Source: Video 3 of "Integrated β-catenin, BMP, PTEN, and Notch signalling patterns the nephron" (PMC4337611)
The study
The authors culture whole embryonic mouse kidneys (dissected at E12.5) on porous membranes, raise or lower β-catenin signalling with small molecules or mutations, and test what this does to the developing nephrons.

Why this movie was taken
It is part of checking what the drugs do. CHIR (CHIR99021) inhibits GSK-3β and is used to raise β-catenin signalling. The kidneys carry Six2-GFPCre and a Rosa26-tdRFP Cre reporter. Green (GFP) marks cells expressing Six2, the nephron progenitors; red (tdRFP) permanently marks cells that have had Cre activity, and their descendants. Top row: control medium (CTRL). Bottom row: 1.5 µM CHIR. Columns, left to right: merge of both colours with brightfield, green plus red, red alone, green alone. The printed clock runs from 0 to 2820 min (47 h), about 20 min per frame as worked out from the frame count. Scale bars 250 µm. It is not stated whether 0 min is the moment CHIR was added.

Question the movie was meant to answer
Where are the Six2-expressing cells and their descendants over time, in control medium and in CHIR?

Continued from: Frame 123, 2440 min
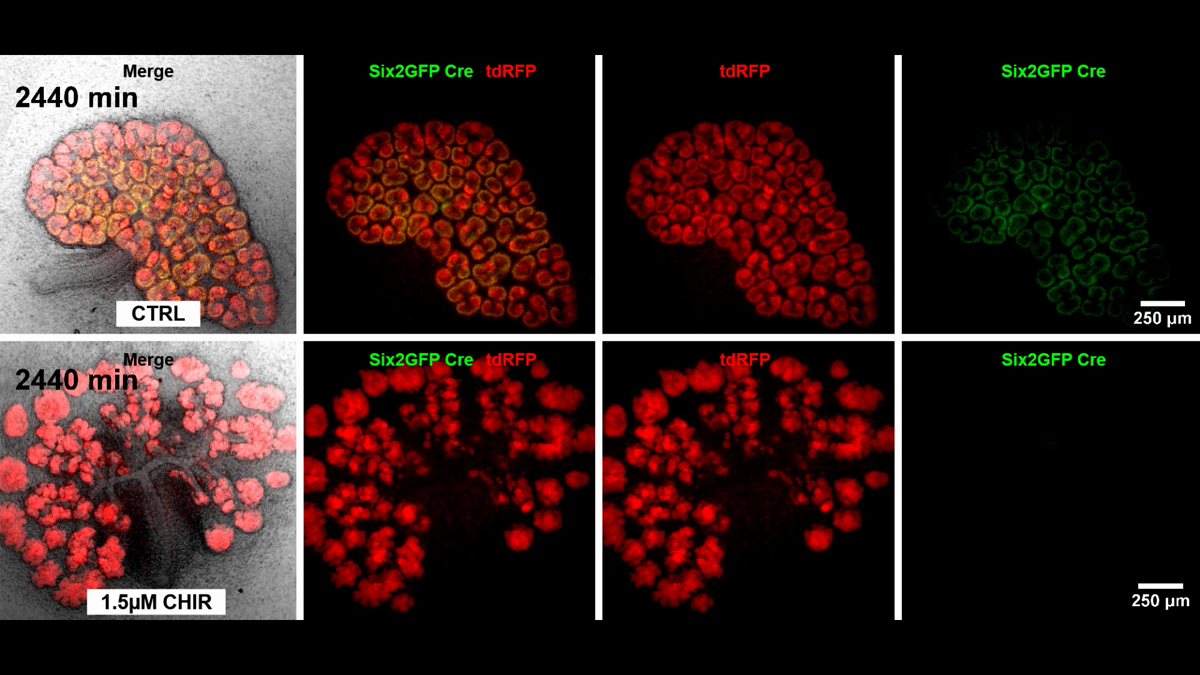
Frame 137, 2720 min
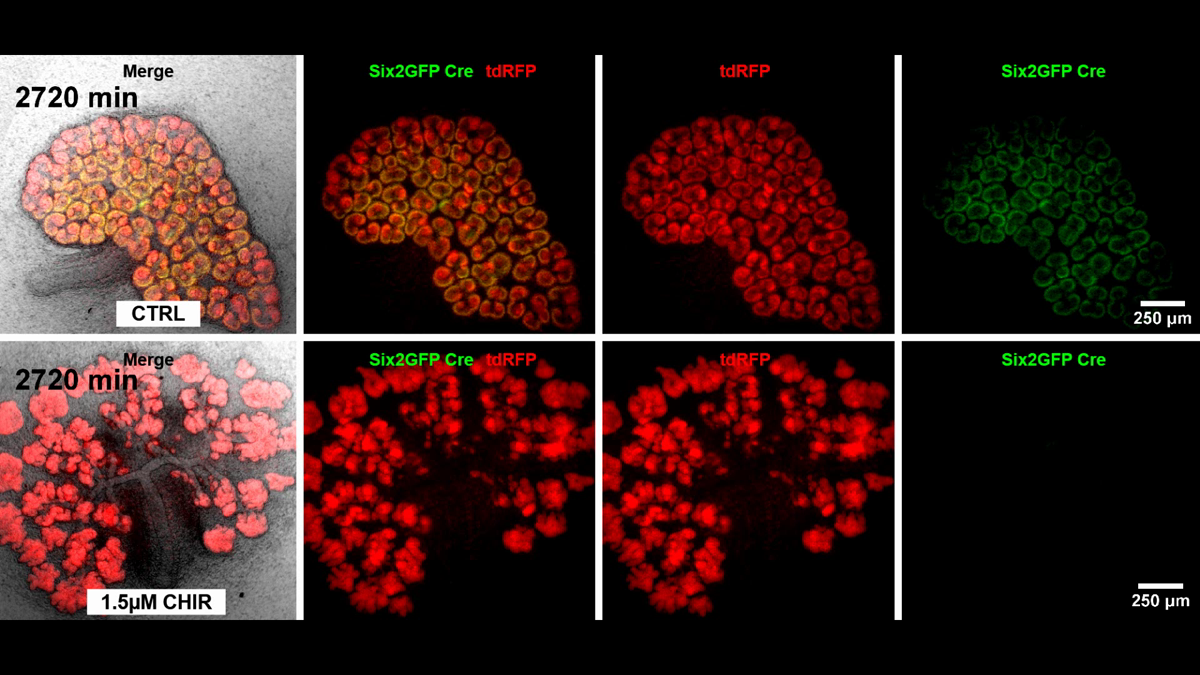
In CHIR, the descendants have largely settled into clusters, and further change is slow. Beads within the former collars broaden and press together, so their dark centres become narrow clefts. The outer clumps widen a little and their margins become more lobed or pointed, but they do not split. Local growth or spreading, with cells still cohering, probably explains this. No lumen or epithelial wall can be resolved, so tdRFP shows survival of the lineage but not whether nephrons are forming.

Six2 expression in CHIR stays at the detection limit, with only a flickering trace beside the central stalks, even as control GFP brightens slightly by 2720 min. The progenitor pool is therefore probably close to exhausted by sustained β-catenin signalling.

The control's caps deepen their folds and keep Six2-expressing rims around compact tdRFP-rich spots, so renewal appears to continue alongside probable differentiation. At the outer margin, rims remain faint while compact tdRFP-rich knots become more prominent within the caps. Differentiation may be outpacing renewal there, though this could also be a slow effect of culture at the edge.

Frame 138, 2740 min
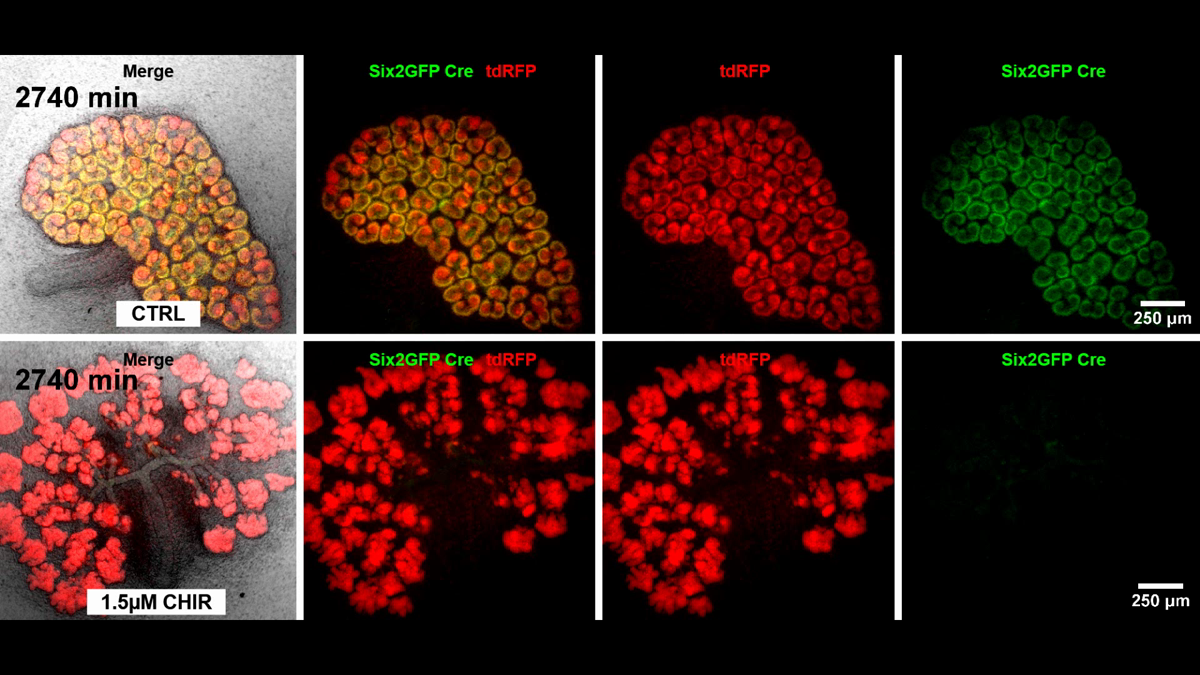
Neither kidney reorganises over these 20 minutes: the tdRFP-marked descendants keep the same positions and shapes, as folded caps in the control and cohesive clusters in CHIR. GFP brightens across the whole control at once and tdRFP rises slightly in both kidneys, which is too fast and too uniform to be progenitors switching Six2 back on, so detection has recovered.

The better view shows nearly complete Six2-expressing rims around the control caps, including many along the outer margin. Poor detection had therefore exaggerated the faintness of the margin, but did not cause all of it. Even now the outermost rims have less GFP per tdRFP than the interior, and caps at the end farthest from the lower lobe have about half as much. Progenitors are retained across most of the organ, with a real local decline in Six2 at its edge.

In CHIR, the same recovery reveals a very faint haze along the central stalks and nearby branches, which lack tdRFP, and almost nothing in the outer clumps. One small patch beside the central stalk is brighter than that haze and carries tdRFP, so a few low-expressing progenitors probably remain. Because control GFP is now bright, this comparison supports near-complete Six2 loss in the surviving lineage more firmly than the dim frames did.

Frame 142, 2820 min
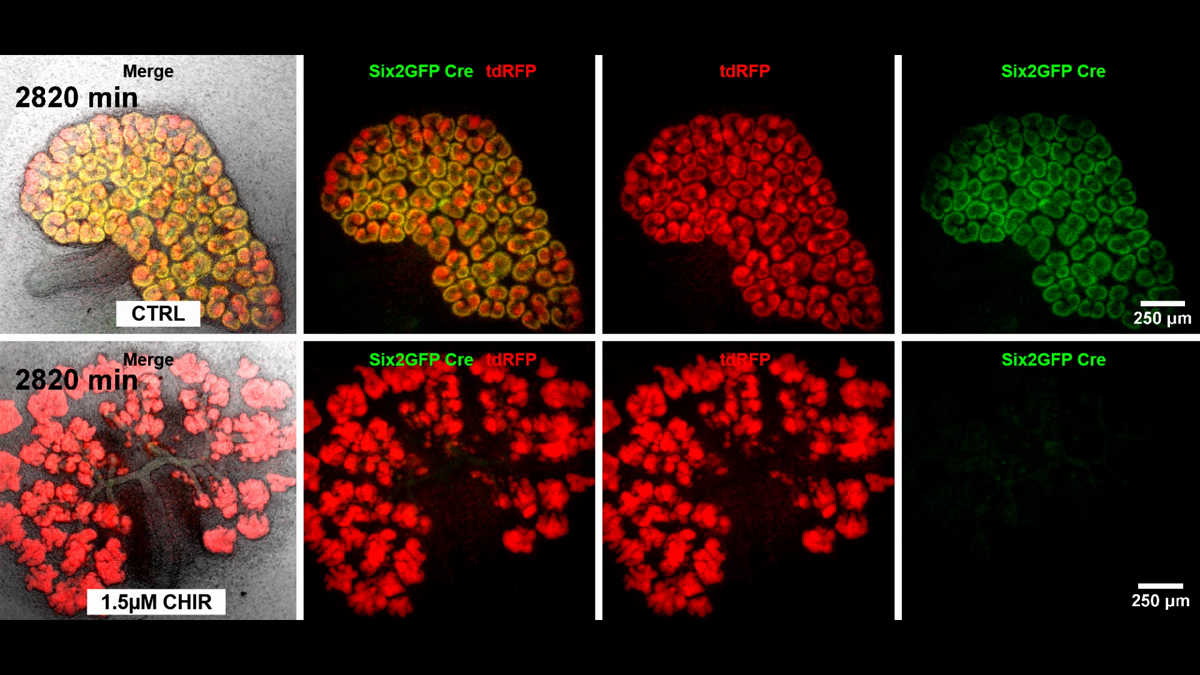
Neither kidney visibly changes its organisation over these 80 minutes, so both end the movie in the states they had already reached. GFP dips and then brightens across the whole control, with cap shapes unchanged, so this is again detection rather than Six2 regulation. In the control, progenitors still form rims around folded caps with tdRFP-rich, GFP-poor interiors, consistent with renewal continuing beside differentiation. Caps at the end farthest from the lower lobe still have only about half the interior's GFP per tdRFP and hold strong tdRFP-rich knots, so Six2 has really weakened there.

In CHIR, the tdRFP-marked lineage survives as lobed clusters, but the brighter detection at 2820 min shows no Six2-expressing rims around them. A faint haze traces branching stalks that largely lack tdRFP and match the ureteric tree in brightfield, probably weak epithelial autofluorescence. One small patch beside the central stalk is about twice as bright as the stalks and overlaps tdRFP, where an arc of Six2-expressing cells stood earlier, so it is probably a last remnant of progenitors.

Raised β-catenin has therefore probably pushed nearly all progenitors out of the Six2 state without eliminating their descendants. Whether these form nephrons needs other markers: in isolated mesenchyme this dose of CHIR permitted induction and differentiation, but high β-catenin activity is known to block epithelialisation (PMC4400645).

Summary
Six2-expressing progenitors cap the ureteric bud tips, where renewal must be balanced against induction into nephrons. In the control, that balance largely holds for 47 h: about a dozen caps at 0 min become dozens of smaller, folded units by 2060–2820 min. Six2 rims persist around tdRFP-rich, GFP-poor interiors, probably differentiating descendants, as the caps divide with presumed tip branching. Late on, caps at one end of the outer margin fall to about half the interior's GFP per tdRFP.

In CHIR, the outer cap layer breaks up by 180–360 min, and cohesive clumps move away from the tips. Up to 660 min GFP per tdRFP declines together in clumps and collars. By 1280–1320 min, when detection matches 660 min, both have lost much of their GFP, clumps most. Only small patches near the stalks stand out at 2060 min. Meanwhile the tdRFP collars thicken, become beaded by about 1800 min and resolve into lobed clusters by 2440–2820 min. Raised β-catenin probably drives progenitors out of the Six2 state and into aggregates. GFP detection fluctuates in both kidneys, largely as a shift that hides dim signal first, so the sudden loss at 720 min is not biological.

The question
The movie answers this clearly for position, partly for fate. In control medium, Six2-expressing cells stay as rims around the caps throughout, weakening only at the margin, and their tdRFP-marked descendants also occupy the folds inside (0, 1080, 2060, 2820 min). In CHIR, Six2 begins throughout the caps, fades in clumps and collars alike, is last seen as arcs beside the bud (1080–1320 min), then as small patches near the stalks (2060 min). By 2820 min no Six2 rims are visible although control GFP is bright, and perhaps one tiny remnant is left. The descendants persist as scattered outer clumps and clusters where the collars were. Nephron identity, cell death and single-cell paths cannot be read here, and only one kidney per condition is shown.

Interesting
1. In CHIR, some progenitors beside the bud keep Six2 longer than detached ones. At 1280–1320 min arcs are clearly brighter than clumps with equal tdRFP, but up to 660 min there is no difference. Bud signals may counter the effect of β-catenin, or these cells may receive less drug. The late pattern is moderately certain, the cause is not. Bead-delivered FGF9 or BMP7, with a β-catenin reporter, could test this.

2. In CHIR, the outer progenitors leave the caps as clumps before evident Six2 loss (360 min, with as much GFP per tdRFP as the collars). A change in adhesion may therefore precede exit from the progenitor state. In isolated progenitors, strong CHIR lowers self-renewal gene expression within 3 h (PMC11463962), and aggregation needs cadherins while induction does not (PMC11463967), so GFP protein may simply be outlasting Six2 transcription. Single-cell tracking, cadherin staining and Six2 antibody staining at 180–360 min would help.

3. By 2440–2820 min, CHIR's ureteric tree looks sparse, with long stalks, while control caps keep multiplying. The paper's TCF/Lef reporter movie shows the same sparse tree in CHIR. There the β-catenin reporter is strongest in the bud, and outer clumps become clearly positive only late. Losing progenitors may starve the tips of GDNF, or CHIR may act on the bud directly. The sparse tree is fairly certain, the cause is not. GDNF rescue and β-catenin activation restricted to progenitors would separate these.

